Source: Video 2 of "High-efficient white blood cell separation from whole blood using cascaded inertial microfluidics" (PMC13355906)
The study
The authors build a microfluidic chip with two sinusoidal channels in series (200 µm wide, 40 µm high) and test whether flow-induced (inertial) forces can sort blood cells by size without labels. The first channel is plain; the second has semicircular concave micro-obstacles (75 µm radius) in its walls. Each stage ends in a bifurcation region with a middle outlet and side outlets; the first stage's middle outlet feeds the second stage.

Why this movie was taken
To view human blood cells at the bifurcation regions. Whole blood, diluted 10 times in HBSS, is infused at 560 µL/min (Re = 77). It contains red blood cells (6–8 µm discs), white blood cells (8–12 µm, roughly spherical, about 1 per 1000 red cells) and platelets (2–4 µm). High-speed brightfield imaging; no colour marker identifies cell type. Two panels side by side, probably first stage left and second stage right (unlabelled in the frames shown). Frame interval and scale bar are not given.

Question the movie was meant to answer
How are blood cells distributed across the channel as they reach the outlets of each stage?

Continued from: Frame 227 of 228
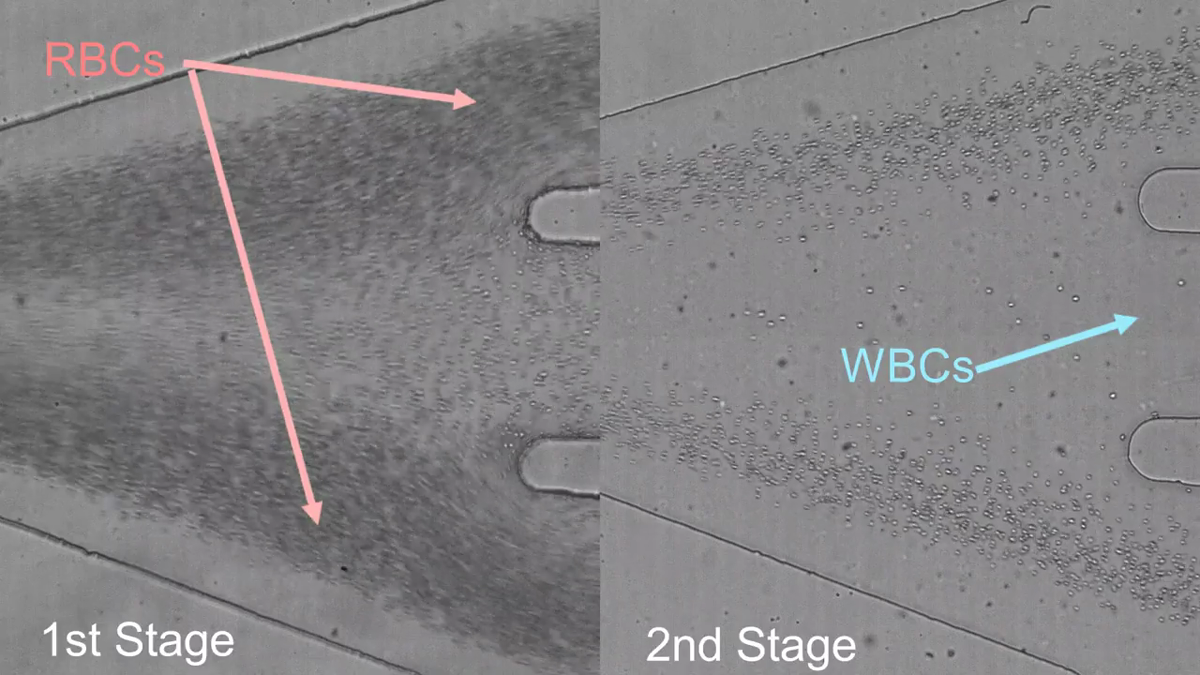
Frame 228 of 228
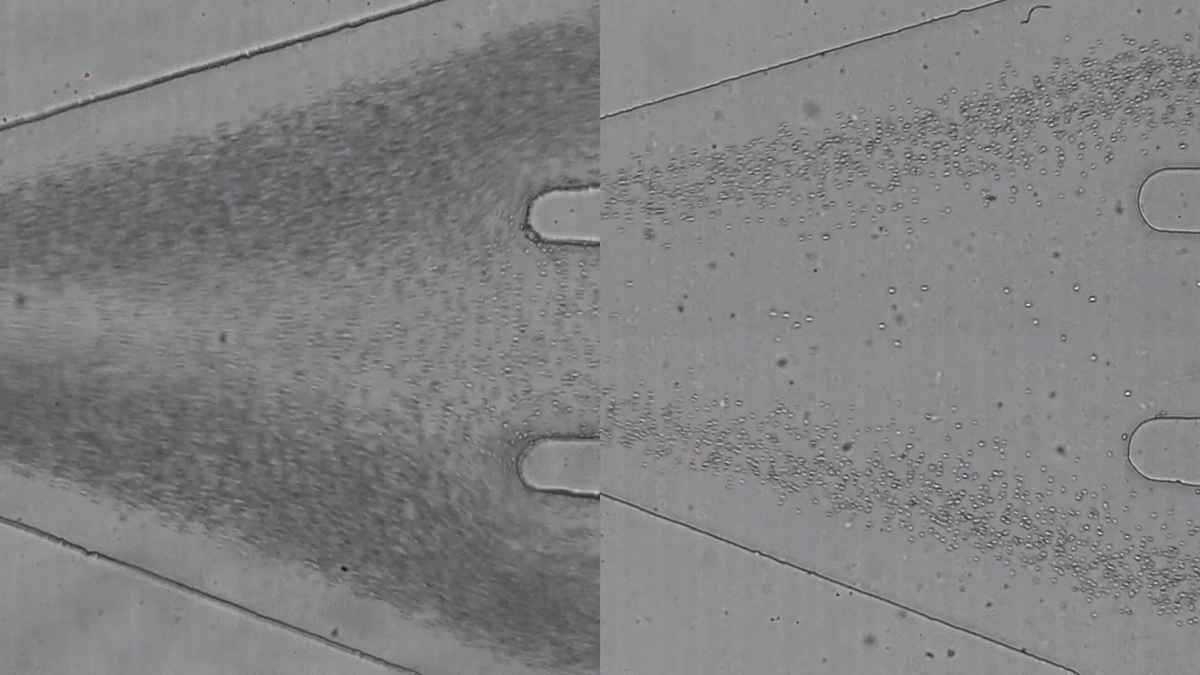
The second stage is still carrying its probable white cells passively to the middle outlet, and one cell at the fringe now shows which way it is going. The cell travelling just inside one divider's line has drawn level with that divider's tip on its inner side, so it is entering the middle outlet. Its strong contrast matches the midstream cells rather than the fainter stragglers, so it is more likely a white cell recovered than a red-cell contaminant.

The group I called a trio appears to contain a fourth cell. It still leads in speed, advancing more than one and a half times as far as cells nearing the dividers, while cells in between cover intermediate distances. This graded slowing, with almost no sideways shift, again points to expanding flow rather than renewed inertial focusing.

The first-stage red-cell bands and populated core are unchanged. The authors' labels have gone, and the same separation is plain without them, though cell identities still rest on appearance and position alone.

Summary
The device sorts blood cells before they reach the bifurcations; what the movie shows is passive transport of cells already arranged. In such channels generally, inertial lift and secondary-flow drag balance differently for large and small cells; this movie shows the outcome, not the forces. From frame 1 to 228, first-stage cells, almost all red cells, travel in two dense lateral bands with a sparser core that feeds stage two. There, remaining red cells form two narrower side bands, while scattered round cells, probably white, occupy the middle. Cells slow about 1.8-fold across the second-stage view. Each of 131 middle cells followed down the expansion kept almost exactly its fractional position between the bands, until flow parts at the dividers. Middle cells arrive unevenly: about a dozen in frame 1, just under twenty in frame 55, about twenty in frames 84 and 113 and over twenty in frame 142. They lean toward one band throughout, about 70% passing on that side, more weakly before frame 84 and easing briefly at 226. Frame interval is not given, so times are frame numbers.

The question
The movie answers the distribution question clearly for red cells and fairly well for white cells. In the first stage, red cells are mainly lateral, but many remain in the core entering the middle outlet (frames 1, 84, 228). In the second stage, side bands hold most cells. The middle holds cells with about twice the contrast of the isolated cells at the band fringes, which supports the authors' "WBCs" label although no marker confirms it; contrast also depends on focus. At the middle outlet, roughly two such cells appear for each faint, probably red, cell, and faint ones are commonest at the band fringes. Cells at the dividers can go either way: strongly contrasted cells were collected after grazing a divider (frames 13–20, 205–213), but one slid into a side outlet (frames 213–224) while a faint neighbour entered the middle. First-stage white cells, and any within second-stage bands, cannot be picked out, so true recovery is unmeasured. The companion bead movie gives the same layout by size: 5-µm beads mostly lateral, 10-µm beads in the middle.

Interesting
1. Probable white cells arrive in groups more than chance predicts: their counts vary about 1.5–2.3 times as much as independent arrival would give, while fringe red cells vary about as chance predicts. One pair drew together and parted again within view (frames 77–98), so it was not adhering, and inert beads also travel in strings. Hydrodynamic interaction upstream is a likely but untested cause. Image the second channel along its length at several white-cell concentrations.

2. The middle stream is broad and off-centre. Uniform 10-µm beads split into two streams on the same side, so neither white-cell subtypes nor chance are needed. The red-cell bands stay symmetric, which argues against unequal outlet resistance. A slight asymmetry of the obstacles or last bend could be responsible; asymmetric obstacles do produce one-sided focusing in related channels [PMC10278993]. Confidence is high for the lean, low for cause. Test a mirror-image chip over a range of flow rates.

3. The second stage's middle is much clearer than the first's. Obstacles may help, but fewer cells also mean fewer collisions, which can disrupt focusing. The difference is clear; its cause is not. Run matched red-cell concentrations and flow rates through channels with and without obstacles.

